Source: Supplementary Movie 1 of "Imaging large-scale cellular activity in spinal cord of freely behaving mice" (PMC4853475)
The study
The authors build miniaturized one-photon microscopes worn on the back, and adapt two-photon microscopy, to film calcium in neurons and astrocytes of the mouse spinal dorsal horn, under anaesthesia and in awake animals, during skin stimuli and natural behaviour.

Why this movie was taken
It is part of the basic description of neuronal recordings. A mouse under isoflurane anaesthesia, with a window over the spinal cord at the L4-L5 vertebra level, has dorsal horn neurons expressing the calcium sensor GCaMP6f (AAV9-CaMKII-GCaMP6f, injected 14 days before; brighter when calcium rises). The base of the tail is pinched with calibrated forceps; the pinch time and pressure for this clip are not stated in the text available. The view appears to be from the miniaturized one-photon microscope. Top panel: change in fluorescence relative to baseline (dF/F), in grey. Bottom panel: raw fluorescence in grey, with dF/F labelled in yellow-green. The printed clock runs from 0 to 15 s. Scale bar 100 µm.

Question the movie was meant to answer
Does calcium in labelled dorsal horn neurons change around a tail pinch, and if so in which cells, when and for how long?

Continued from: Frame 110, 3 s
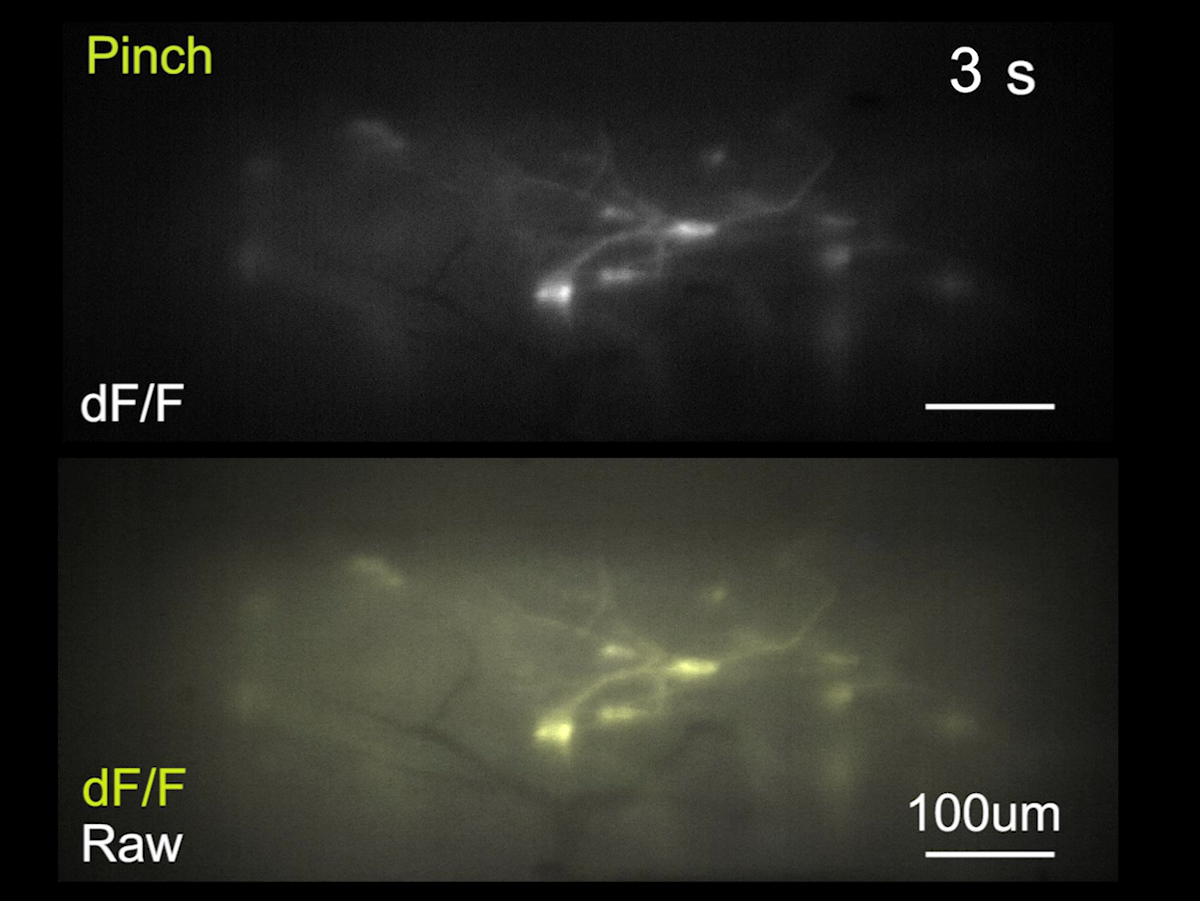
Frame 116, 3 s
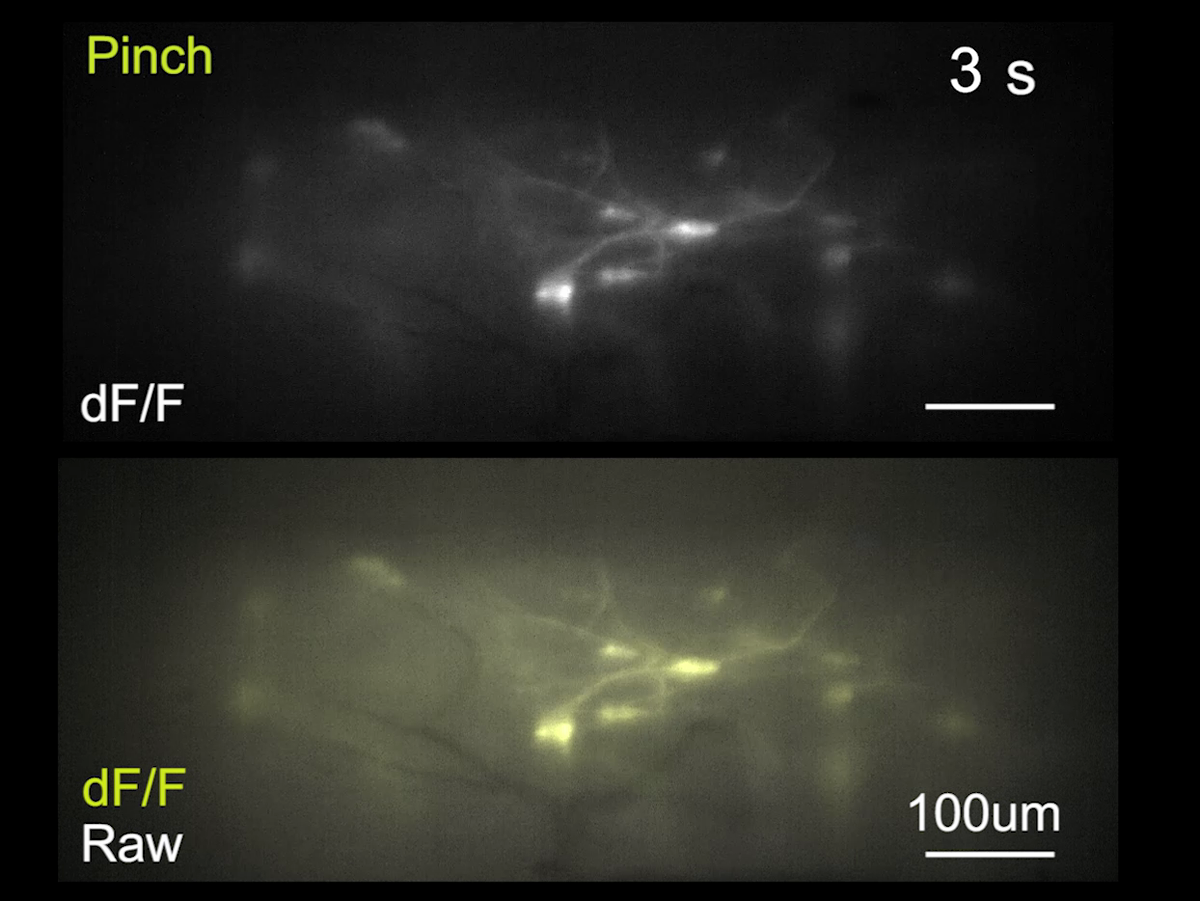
Calcium is still rising in the most active dorsal horn neurons under the pinch label. The elongated cell gains about a fifth in a fifth of a second. The cell below the bright neuron gains less, but part of it now exceeds the display limit, so its apparent slowing does not show that entry and removal are balanced. The bright neuron accelerates, brightening by about a third, and is now one of the fastest risers. It may have needed more sustained drive to reach strong firing, or may be catching up as inhibition weakens.

The tissue moves again, which helps separate movement from activity. The lower limb of the curved vessel, where it meets the forked vessel, loses its dark dF/F outline while the arc above darkens for a few frames; the rest of the forked vessel stays dark. Such a quick change along one vessel favours a shift or refocusing over activity-driven dilation. The distant spot at the field's edge keeps brightening through it, making a real calcium rise there more credible.

The long process toward the distant patch and the finer upward branch stay about equally traceable, so neither shows calcium newly spreading or retreating here.

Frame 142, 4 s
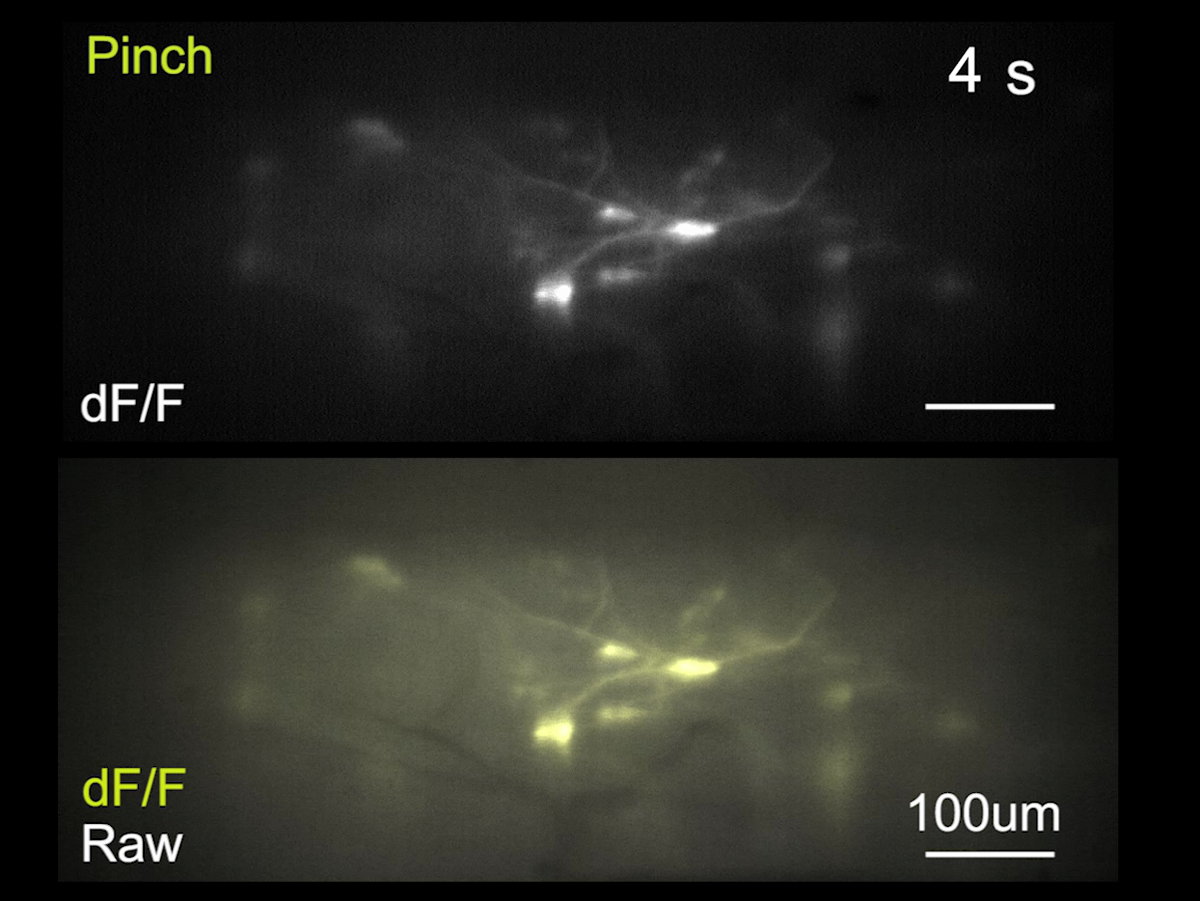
Individual dorsal horn neurons now go different ways under the pinch label. The elongated cell and the bright neuron each gain about a quarter to a third over not quite a second, so calcium entry there still exceeds removal. The bright neuron, which sits where several processes meet and can be called the branch-point cell, catches up most clearly. The cell below it stays high but is partly beyond the display limit, while the smaller elongated cell slips by about a tenth. The long process beside the branch-point cell becomes easier to trace as that cell brightens, which fits it belonging to that neuron.

The diffuse signal peaks at about 4 s and then falls by about a fifth by the end, together with the curved strand and the distant spot at the field's edge. Weakening afferent drive or growing local inhibition could lower neuropil calcium first, since thin processes clear calcium quickly. Less out-of-focus light is another explanation.

Faint spots appear beside the curved strand, a dim spot above the elongated cell extends into a streak about 35 µm long, and the hazy patch below the paired cells strengthens as the pair fades, mainly the upper one. These may be later-recruited neurons or processes, but refocusing remains possible.

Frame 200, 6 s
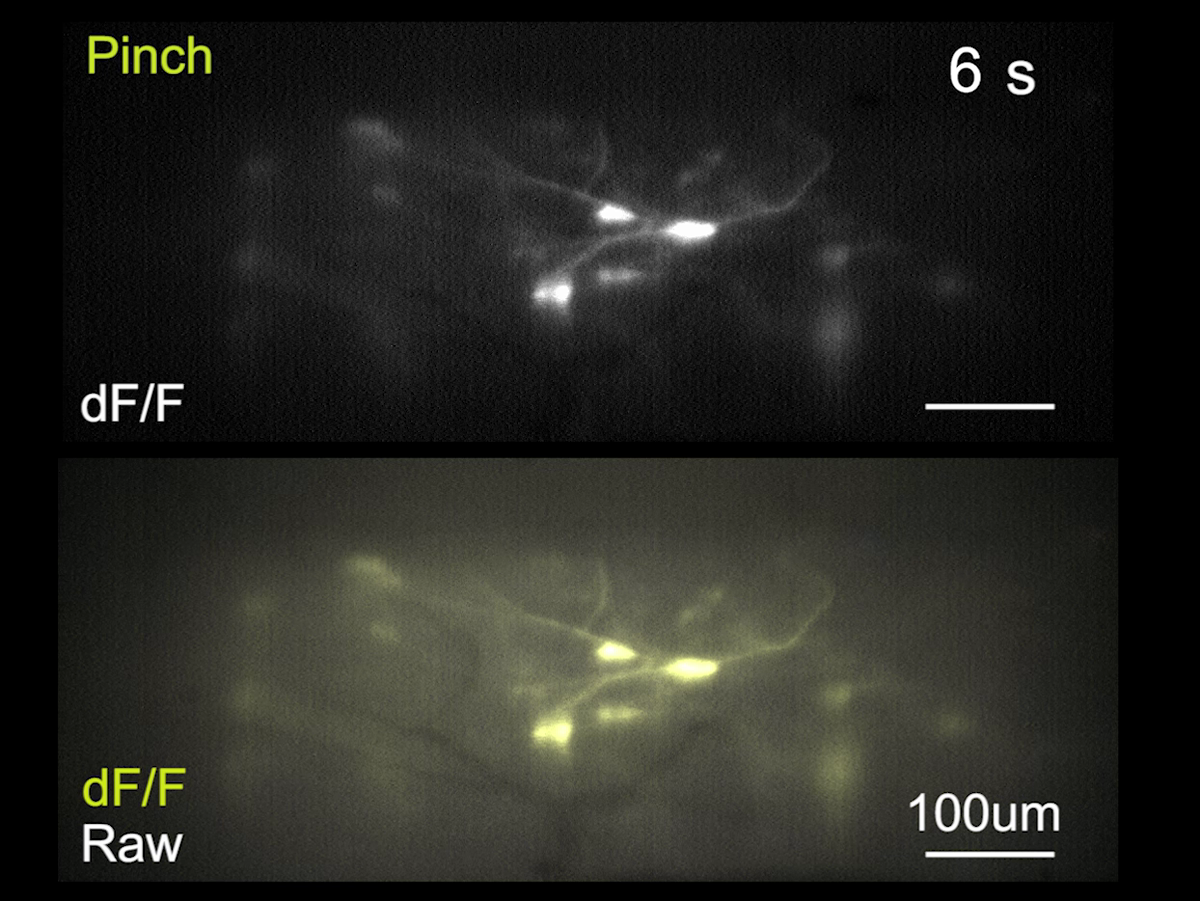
The responding dorsal horn neurons now diverge while the pinch label stays on. The branch-point cell gains calcium steadily over about two seconds, by about half, until it rivals the elongated cell, which looks saturated, so further gains there could be hidden. The cell below dims slightly, though much of it is also clipped. Opposite trends in cells so close together are hard to explain by a uniform change in afferent drive. Slice recordings show that some dorsal horn neurons adapt quickly and others fire tonically or after a delay. A slow ramp like this could also reflect NMDA-receptor or neuropeptide depolarisation building under sustained input; the movie cannot separate these. The long process beside the branch-point cell gains contrast more than the curved strand does, so it probably belongs to that cell.

The diffuse haze eases only slightly while the main processes stand out more clearly, consistent with waning neuropil activity. A weak new spot near the distant patch appears at about 5.4 s and persists, perhaps a late-recruited neuron. The curved vessel sharpens over the same period, so refocusing may contribute to both changes.

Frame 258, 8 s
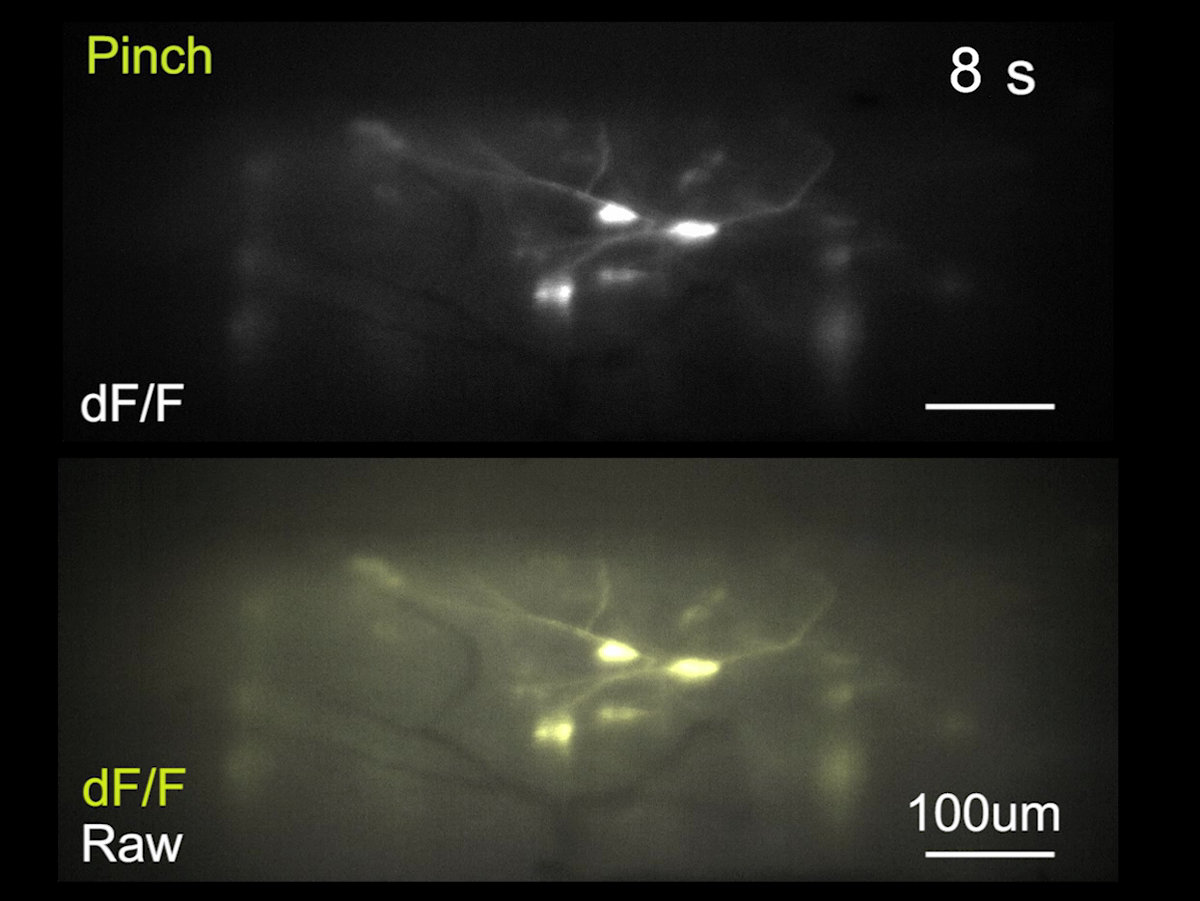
The core responders still hold high calcium about six seconds into the labelled pinch, so sustained input probably keeps them firing. The branch-point cell gains a little more and now looks as saturated as the elongated cell. The cell below loses about a tenth of its signal, and the smaller elongated cell about a seventh, consistent with slow adaptation or growing inhibition, though GCaMP6f cannot separate these.

The weaker responders change more. In the pair farther along the cord, the lower cell fades a little while the upper one recovers about a third, and the isolated spot beyond them loses nearly a third. The weak spot near the distant patch, which I had suggested was a late-recruited neuron, also fades; it looks transient. At the field's edge, the earlier spot becomes less distinct while a new hazy patch emerges about 55 µm below it, clear by 7 s, perhaps reflecting different neurons or neuropil becoming active.

The cord then shifts late in the interval: vessels sharpen and leave dark dF/F outlines, a fine branch toward the distant patch becomes clearer, and the curved strand softens. These process changes are probably refocusing, which may also affect the distant signals, including the upper paired cell's recovery.

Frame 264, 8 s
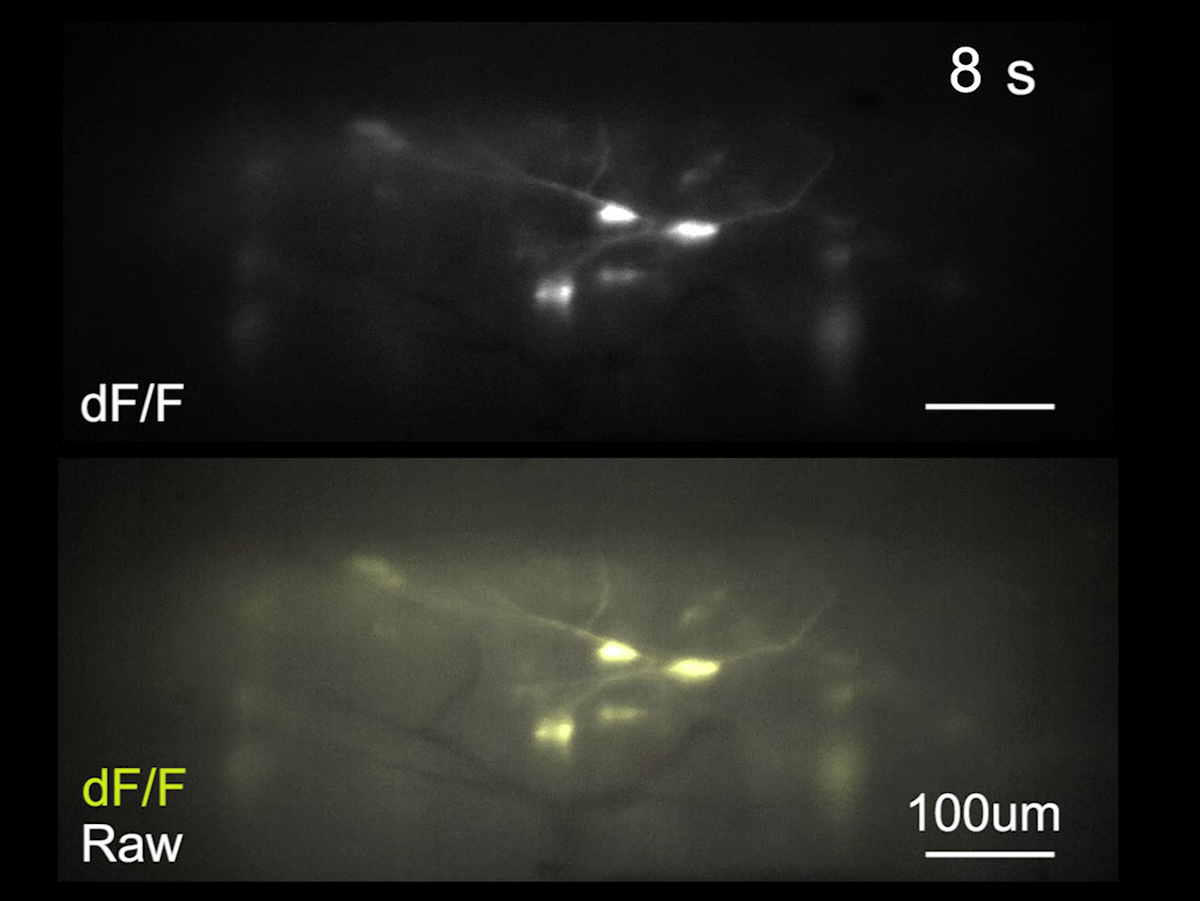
The pinch label now disappears, about six seconds after it came on, but calcium stays high in the core dorsal horn neurons. The branch-point cell and the elongated cell still look saturated, and the cell below the bright neuron dims only a little. The label goes off only a fraction of a second before the interval ends, so this is too early to call after-discharge (firing that outlasts the stimulus). GCaMP6f decays over hundreds of milliseconds after strong firing, and saturation would hide an initial fall.

The diffuse haze and the thin processes, including the curved strand and the far end of the branch toward the distant patch, soften gradually. Fading input and quick calcium clearance from thin neurites could contribute. However, the vessels and their dark dF/F outlines blur at the same time, as expected if the cord shifts when the forceps release, so refocusing is at least as likely. The coming seconds should separate slow sensor decay from continued firing.

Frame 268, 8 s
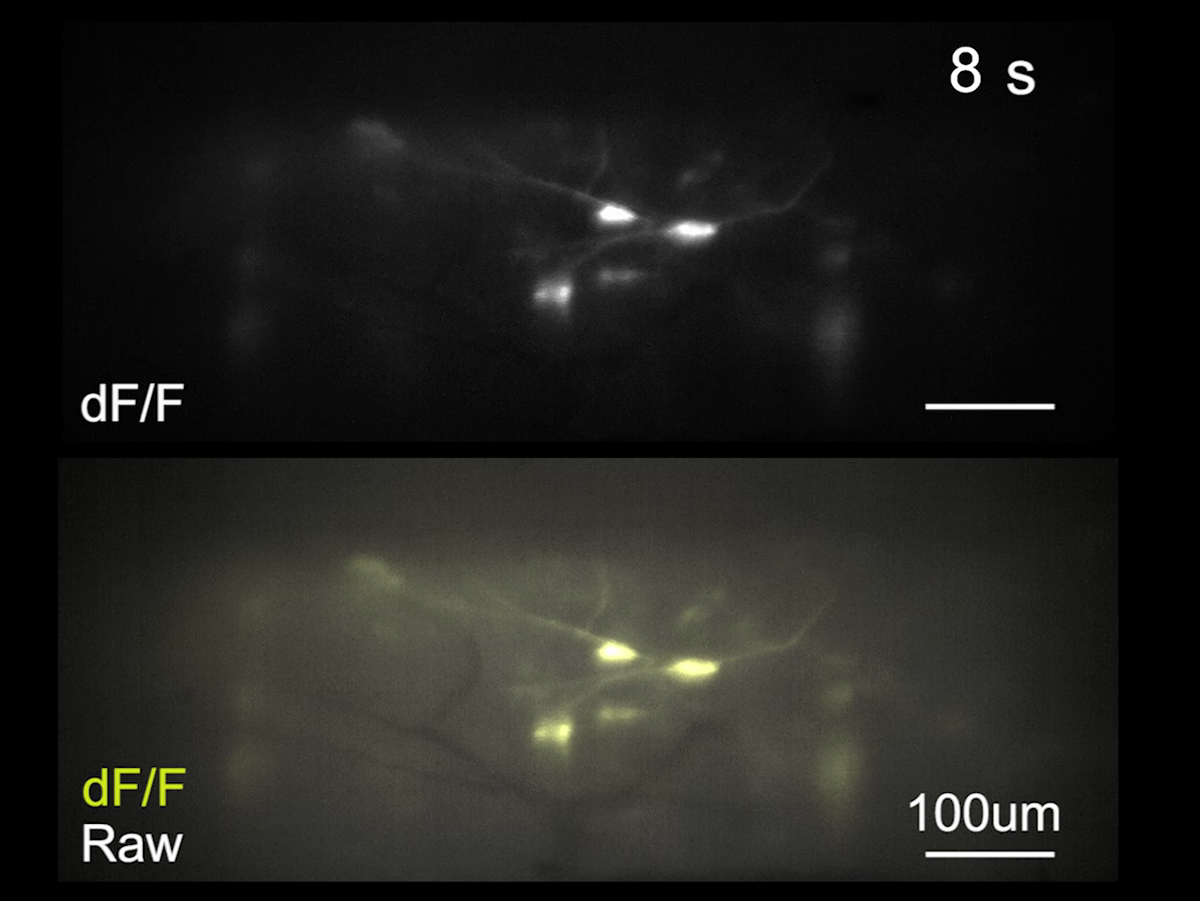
Calcium has begun to fall across the diffuse neuropil just after the pinch label disappeared, and the core neurons have started to follow more slowly. Over little more than a tenth of a second, the dF/F haze around the active cells and toward the distant patch thins by about a fifth, and that patch and the processes reaching toward it fade. Afferent drive probably drops as pressure is released, and thin neurites, with a large surface for their volume, can clear calcium faster than somata. The curved vessel stays about as visible in the raw view while the haze falls, so refocusing explains this dimming less well than I suggested before, although a small shift remains possible.

The cell below the branch-point cell loses about a tenth and the smaller elongated cell a little more. The elongated cell still reaches the display limit, but its saturated core shrinks by nearly half; the branch-point cell's core shrinks only slightly. This is still within the time GCaMP6f needs to decay after strong firing, so it is no evidence of after-discharge.

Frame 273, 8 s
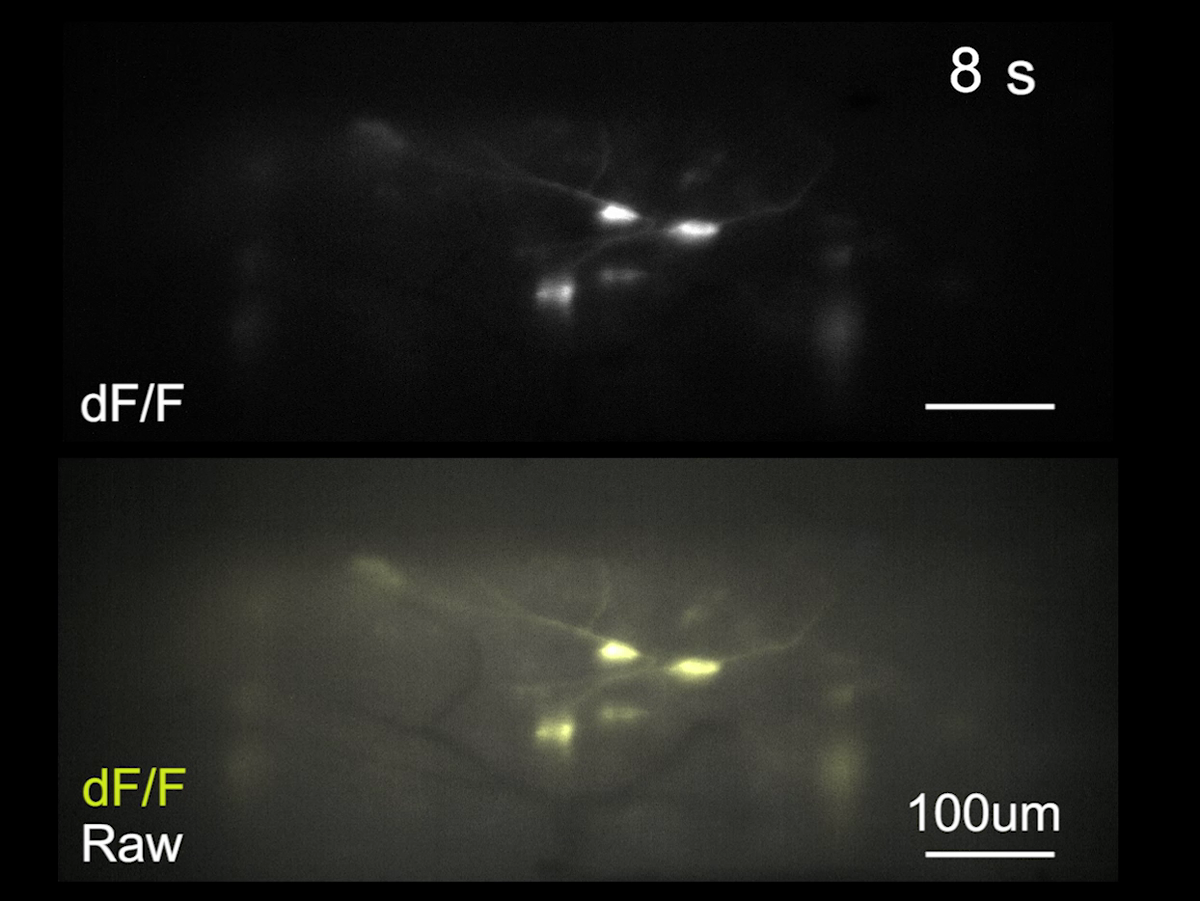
Calcium keeps falling across the response, which is what loss of pinch drive should produce as pumps and exchangers outpace calcium entry. Over a fraction of a second the remaining haze, the distant patch, the blurred signals toward both ends of the field and the far end of the bent process lose roughly a fifth to a quarter of their signal. The cell below the branch-point cell loses rather less in proportion, so strongly responding somata decline too, but more slowly than neuropil.

The elongated cell is now visibly falling as well: its saturated core shrinks to less than half its size at the start of the interval. The branch-point cell remains mostly saturated and fades least. It may be firing on, or calcium may be falling from a level too high for the display to show, so its persistence still does not establish after-discharge.

The cells also move together by about 1 µm along the cord, perhaps as the tissue relaxes after release. That sideways shift is too small to explain the broad dimming, though a slight focus change could add to it.

